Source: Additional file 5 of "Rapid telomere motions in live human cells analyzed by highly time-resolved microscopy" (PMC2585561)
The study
The authors label telomeres (chromosome ends) in cultured human cancer cells with low levels of a GFP-tagged telomere-binding protein, TRF1 or TRF2. They film whole nuclei in 3-D, track individual spots, and ask how their motion relates to telomere length, capping and energy supply.

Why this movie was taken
It is one of the example recordings behind the tracking method. Single greyscale panel; bright spots are GFP-labelled telomeres. The cells are most likely UMUC3 bladder carcinoma, the paper's main line, but the caption names neither the line nor whether the tag is on TRF1 or TRF2. No treatment is mentioned. Stacks of 17 focal planes, 0.5 µm apart, were taken every second for 200 s on the OMX microscope; frames are probably projections of these stacks. The red counter's last number runs from 0 to 199, consistent with one step per second. Playback is 10 frames per second. No scale bar.

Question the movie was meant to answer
Over about 200 s, what movement is seen in the individual spots and in the nucleus as a whole?

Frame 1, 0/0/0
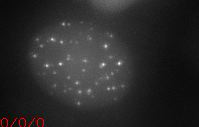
This is an interphase nucleus whose chromosome ends are marked by a GFP-tagged shelterin protein, TRF1 or TRF2. Both bind double-stranded TTAGGG repeats directly and help form the cap that hides chromosome ends from DNA repair. In other work, TRF proteins exchange between telomeres and a free nucleoplasmic pool, so each spot marks a place where many copies are bound, even as individual molecules come and go.

Each telomere is tethered to its own chromosome, so thermal jostling and ATP-dependent chromatin activity should normally move it only within a small territory. The filming asks how far single telomeres wander, and whether the whole nucleus also drifts, turns or deforms, which would carry all of them together.

At the start, roughly 40 to 50 telomere signals lie scattered from the nuclear interior to its edge, with no mitotic alignment. A human cancer cell should have more than 90 ends, so some are probably too dim to see, overlapping in projection or clustered; several close pairs fit this. Brightness varies widely, plausibly with repeat length, though clustering and focal depth also contribute. The haze filling the oval nucleus is probably unbound protein plus out-of-focus light. Motion cannot yet be judged.

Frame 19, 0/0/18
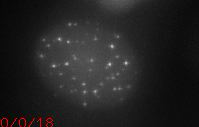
The chromosome ends travel together while rearranging only slightly among themselves, as expected if each is tethered within its own stretch of chromatin. Over about 18 s, nearly all the telomeres shift steadily in the same direction, by roughly 5–6% of the nuclear width, and their constellation stays recognisable. The neighbouring nucleus moves the same way by a similar amount, so much of this is probably stage or sample drift rather than migration of this nucleus.

Against that shared shift, some telomeres do move relative to each other. Two bright ones near the lower edge gradually change their sideways offset, and a close pair in the interior goes from nearly stacked to tilted. These shifts, only a few percent of the nuclear width, fit constrained local chromatin motion, thermal or ATP-driven. Slight nuclear deformation could contribute too, since several telomeres in that lower region lag behind the rest. There is no clear rotation of the whole nucleus.

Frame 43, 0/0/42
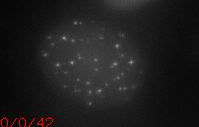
The telomeres keep their neighbourhood arrangement while individual ends jostle inside it, as expected for chromatin-tethered sites. The whole array shifts again in the same direction, by about 5% of the nuclear width in 24 s, more slowly than before. The neighbouring nucleus keeps step until about 36 s, which fits sample or stage drift, then jumps ahead, so at least one of the two nuclei has begun to move on its own account. The array is also spreading slightly: telomeres on the left lag, those on the right lead, and distances across the nucleus grow by about 1–1.5%. Slight deformation therefore remains possible, while no clear rotation emerges.

Local movement is small but uneven. Two central telomeres change their sideways offset, drift back, then change it again, for a net shift of about 1.5%. One telomere in the lower interior slides further, about 2% toward the lower edge, and two dim partners below it draw about 1% closer. Thermal jostling and ATP-dependent chromatin activity are both plausible causes.

Many telomeres and the nucleoplasmic haze dim, probably through photobleaching, so the fading is not evidence of shelterin loss.

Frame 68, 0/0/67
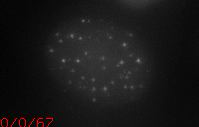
The nucleus now turns slightly as it shifts, carrying its telomeres along as one connected chromatin array. After 25 s their common displacement is about 7% of the nuclear width, and it speeds up in roughly the last 8 s. Telomeres near the upper margin move well over one and a half times as far sideways as those near the lower margin, while those on the left rise more than those on the right. That pattern fits a clockwise rotation of about 2–3°. The array also lengthens by 2–3% along roughly the direction of travel, so the nucleus is either deforming or tilting as it turns. The neighbouring nucleus moves the same way but nearly twice as far, so shared drift cannot be the whole explanation; movement of the cells themselves probably contributes.

Within the array, one close pair at the lower right separates by about 2% of the nuclear width. The stacked pair in the interior does the opposite: its two signals run together and by about 62 s form a single focus, through overlap or because one partner fades or leaves focus. Both changes are small and local, as tethered chromatin motion would allow. General dimming continues, again probably from bleaching.

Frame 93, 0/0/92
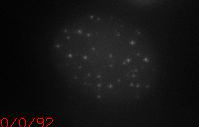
The nucleus keeps turning clockwise as a unit, and most of its telomeres ride along as passengers. Telomeres near the upper edge move over one and a half times as far sideways as those at the bottom, and those on the left rise clearly while the rightmost barely rise. Both gradients give about 2.5° in 25 s, similar to the previous interval, so rotation is a real part of the motion, alongside a further slight lengthening of the array. Straight stage drift cannot produce the turn. Nor does it fully explain the shared shift of about 7% of the nuclear width: the neighbouring nucleus moves the same way at first but has almost stopped by about 85 s, while this nucleus carries on. Whether cytoskeletal force on the nucleus or movement of the whole cell drives the motion remains open.

Local motion stays small. The topmost pair separates by about 1% of the nuclear width, mostly in the first 13 s, then holds. The lower-right pair that had opened keeps its wider spacing within measurement error, fitting tethered chromatin motion rather than directed travel.

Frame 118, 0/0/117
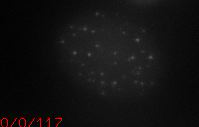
The nucleus is still being carried the same way, but its turning has slowed. Its telomeres shift together by about 5% of the nuclear width in 25 s, at a fairly even pace. The neighbouring nucleus no longer keeps step: the part of it still in view moves sideways only about a quarter to a third as far, so this nucleus is probably moving with its own cell rather than only with the sample. Upper telomeres now outrun lower ones by only about a third, and the left side rises only slightly more than the right, which fits roughly 1° of clockwise rotation. The turn is therefore not a constant spin; a change in cytoskeletal force or in the cell's shape could explain this, but neither is visible.

Individual ends make small local moves. One telomere in the lower interior slides another 1.5% toward the dim pair below it, and two lower-central telomeres spread sideways by about 1%, against what the rotation alone would do, so both are probably local chromatin motion. The topmost pair closes very slightly. One dim lower telomere nearly disappears, more likely through bleaching or defocus than shelterin loss.

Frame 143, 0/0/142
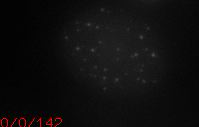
The nucleus keeps turning clockwise, somewhat faster than in the last interval, while its chromatin holds the telomeres in nearly the same arrangement. The array shifts by about 5% of the nuclear width in 25 s, at a fairly even pace. Telomeres at the top travel more than twice as far sideways as those at the bottom, and the left ones rise about twice as much as the right ones, which together give roughly 2°. The turn since about 42 s now totals roughly 8°, always in the same sense but unevenly. Persistent cytoskeletal force on the nucleus or slow rotation of the whole cell could do this. Only a sliver of the neighbouring nucleus remains in view; it still shifts the same way, so drift may contribute to the translation, but its size can no longer be judged well.

Two vertically aligned lower-central telomeres gradually slide past each other by about 1% of the nuclear width beyond what rotation predicts, mostly in the second half. The lower-interior telomere that had been sliding toward the edge slips back by about 1.5%. This fits local, tethered chromatin motion. Further dimming is probably bleaching.

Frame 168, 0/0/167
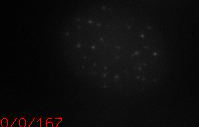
The nucleus has almost stopped being carried along, but its slow clockwise turn continues. Its telomeres rise together mainly in the first 8–12 s; then those on the right nearly hold position while those on the left still creep upward. The shared shift is only about 2% of the nuclear width, down from about 5%. Upper telomeres still move sideways and lower ones hardly do, while left ones rise two to three times as far as right ones, which gives roughly 1–1.5°, or about 9° since 42 s. Because the turn outlasts most of the translation, the two may have partly separate causes, though a moving cell could both carry and turn its nucleus. The neighbouring nucleus has almost left the field and is now a poor reference.

Within the array, one telomere in the lower right slips gradually inward by about 1% more than its neighbours. Two dim lower-left ones draw closer by about 1%, though faint signal makes this less certain. Both fit tethered chromatin motion.

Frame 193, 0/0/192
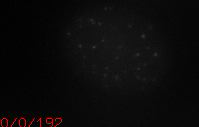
The nucleus has nearly come to rest, while its chromatin still lets individual chromosome ends move locally. The shared shift has fallen to 1% of the nuclear width or less, and the earlier upward travel has ended. Upper telomeres still edge slightly further sideways than lower ones, leaving at most about 1° of clockwise turn. Translation and rotation fade together to this near-standstill, which would fit one moving cell but does not prove it.

With little shared motion to subtract, local movement is easier to see. One interior telomere gradually closes on its lower neighbour by 1.5–2% of the nuclear width, and a telomere in the lower right slips almost 2% inward. From about 180 s, a bright upper-left focus spreads into two signals. It was probably two telomeres overlapping or loosely associated, though one entering focus could look similar; thus not every spot is one chromosome end.

Over the recording, telomeres jostle within a preserved constellation as the nucleus shifts and turns roughly 10°. Thermal and ATP-driven contributions cannot be separated here.

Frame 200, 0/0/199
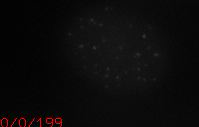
The nucleus is now essentially at rest, and its chromatin keeps the telomeres in the same constellation through the final 7 s. The array creeps sideways by only about 1% of the nuclear width. The left side no longer rises relative to the right, so I see no further clockwise turn; the interval is too short to tell whether it has ended or paused.

The upper-left focus still shows two unequal signals, perhaps slightly farther apart. Its persistence makes two telomeres more likely than a momentary fluctuation, although a change in focus remains possible. Other relative shifts are no larger than the flicker between seconds. Dim lower-left telomeres fade and reappear, which argues that such disappearances are limits of detection rather than shelterin loss.

Over about 200 s, shared nuclear displacement and turning thus exceed the small, mostly confined movements of individual telomeres. Tracking must remove that shared motion before local chromatin dynamics can be measured.

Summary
Chromatin holds the chromosome ends of this interphase nucleus in a well-preserved neighbourhood pattern. Each telomere, marked by bound GFP-TRF1 or TRF2, jostles locally while the nucleus carries the whole set. From 0 to 42 s the telomeres shift together by roughly 10% of the nuclear width, with less than 1° of rotation. By 117 s the nucleus has moved farther and turned about 6° clockwise; by 167 s the turn reaches 9–10°. Translation and turning then fade, leaving a net shift of about 35% and a turn of 10–11° by 199 s.

The neighbouring nucleus moves in step only until about 36 s. It then travels about twice as far as this nucleus until about 66 s, and almost stops by 85 s while this one continues. Shared sample drift can therefore explain the early shift but not all of the later motion; movement of the cells or of nuclei within them probably adds to it. The array also stretches by about 5% along roughly the direction of travel by 167 s, so it is not perfectly rigid. Thermal jostling and ATP-driven chromatin activity could both move individual ends. Progressive dimming is probably photobleaching.

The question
Individual telomeres make small, slow, local movements. Once shared shift, turn and stretch are removed, a typical telomere moves about 0.5% of the nuclear width in 10 s, 1% in 40 s and a little over 1% in 80 s. They differ: at 40 s some move less than half as far as the median and others nearly twice as far, and one lower-interior telomere ends about 6–7% from its starting place within the nucleus. None visibly crosses the nucleus. Displacement is still rising at 80 s, so this movie shows slow local motion but no fixed limit; in other work telomeres in several cell lines move subdiffusively (PMC4560783). The nucleus as a whole moves far more: it translates (0, 42 and 117 s), turns about 10° (mainly 42 to 167 s) and nearly stops by 199 s. The answer is clear that shared motion dominates. It is partial for individual ends, because widening or tilt mimics local displacement, fading hides dim telomeres, projection loses depth and there is no scale bar. It cannot show what drives the motion, or any dependence on telomere length, capping or energy.

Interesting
1. The nucleus turns unevenly, then stops, and moves out of step with its neighbour. Cytoskeletal force or movement of the whole cell could cause this. In isolated Caco-2 carcinoma cells nuclei also rotate, at about 50° per hour on average (PMC12387757); this turn, about 10° in under 3 min, is several times faster. I am confident of the turn, not its cause. Imaging fixed beads with a cytoplasmic marker, then inhibiting dynein or actomyosin or disrupting LINC complexes, would separate these.

2. The telomere array stretches by about 5% along one axis, mostly between 42 and 92 s, overlapping the fastest turning, and eases to about 3% by the end. The nucleus may be deforming under load, or tilting so that its projection changes. I am fairly sure of the stretch, moderately of the easing, and unsure of the cause. Fitting rotation and strain to the original 3-D coordinates, with a lamina marker, would decide.

3. Some foci probably contain two telomeres. The upper-left focus has a shoulder from 0 to about 46 s, looks nearly single from about 55 to 155 s, and resolves into two unequal signals by 186 s. An interior pair runs together into one focus by about 62 s. These could be loosely associated ends, sister telomeres or chance neighbours. I am moderately sure of two signals, but not of physical association. Chromosome-specific subtelomere labels, a replication marker and correlated 3-D tracking would test this.

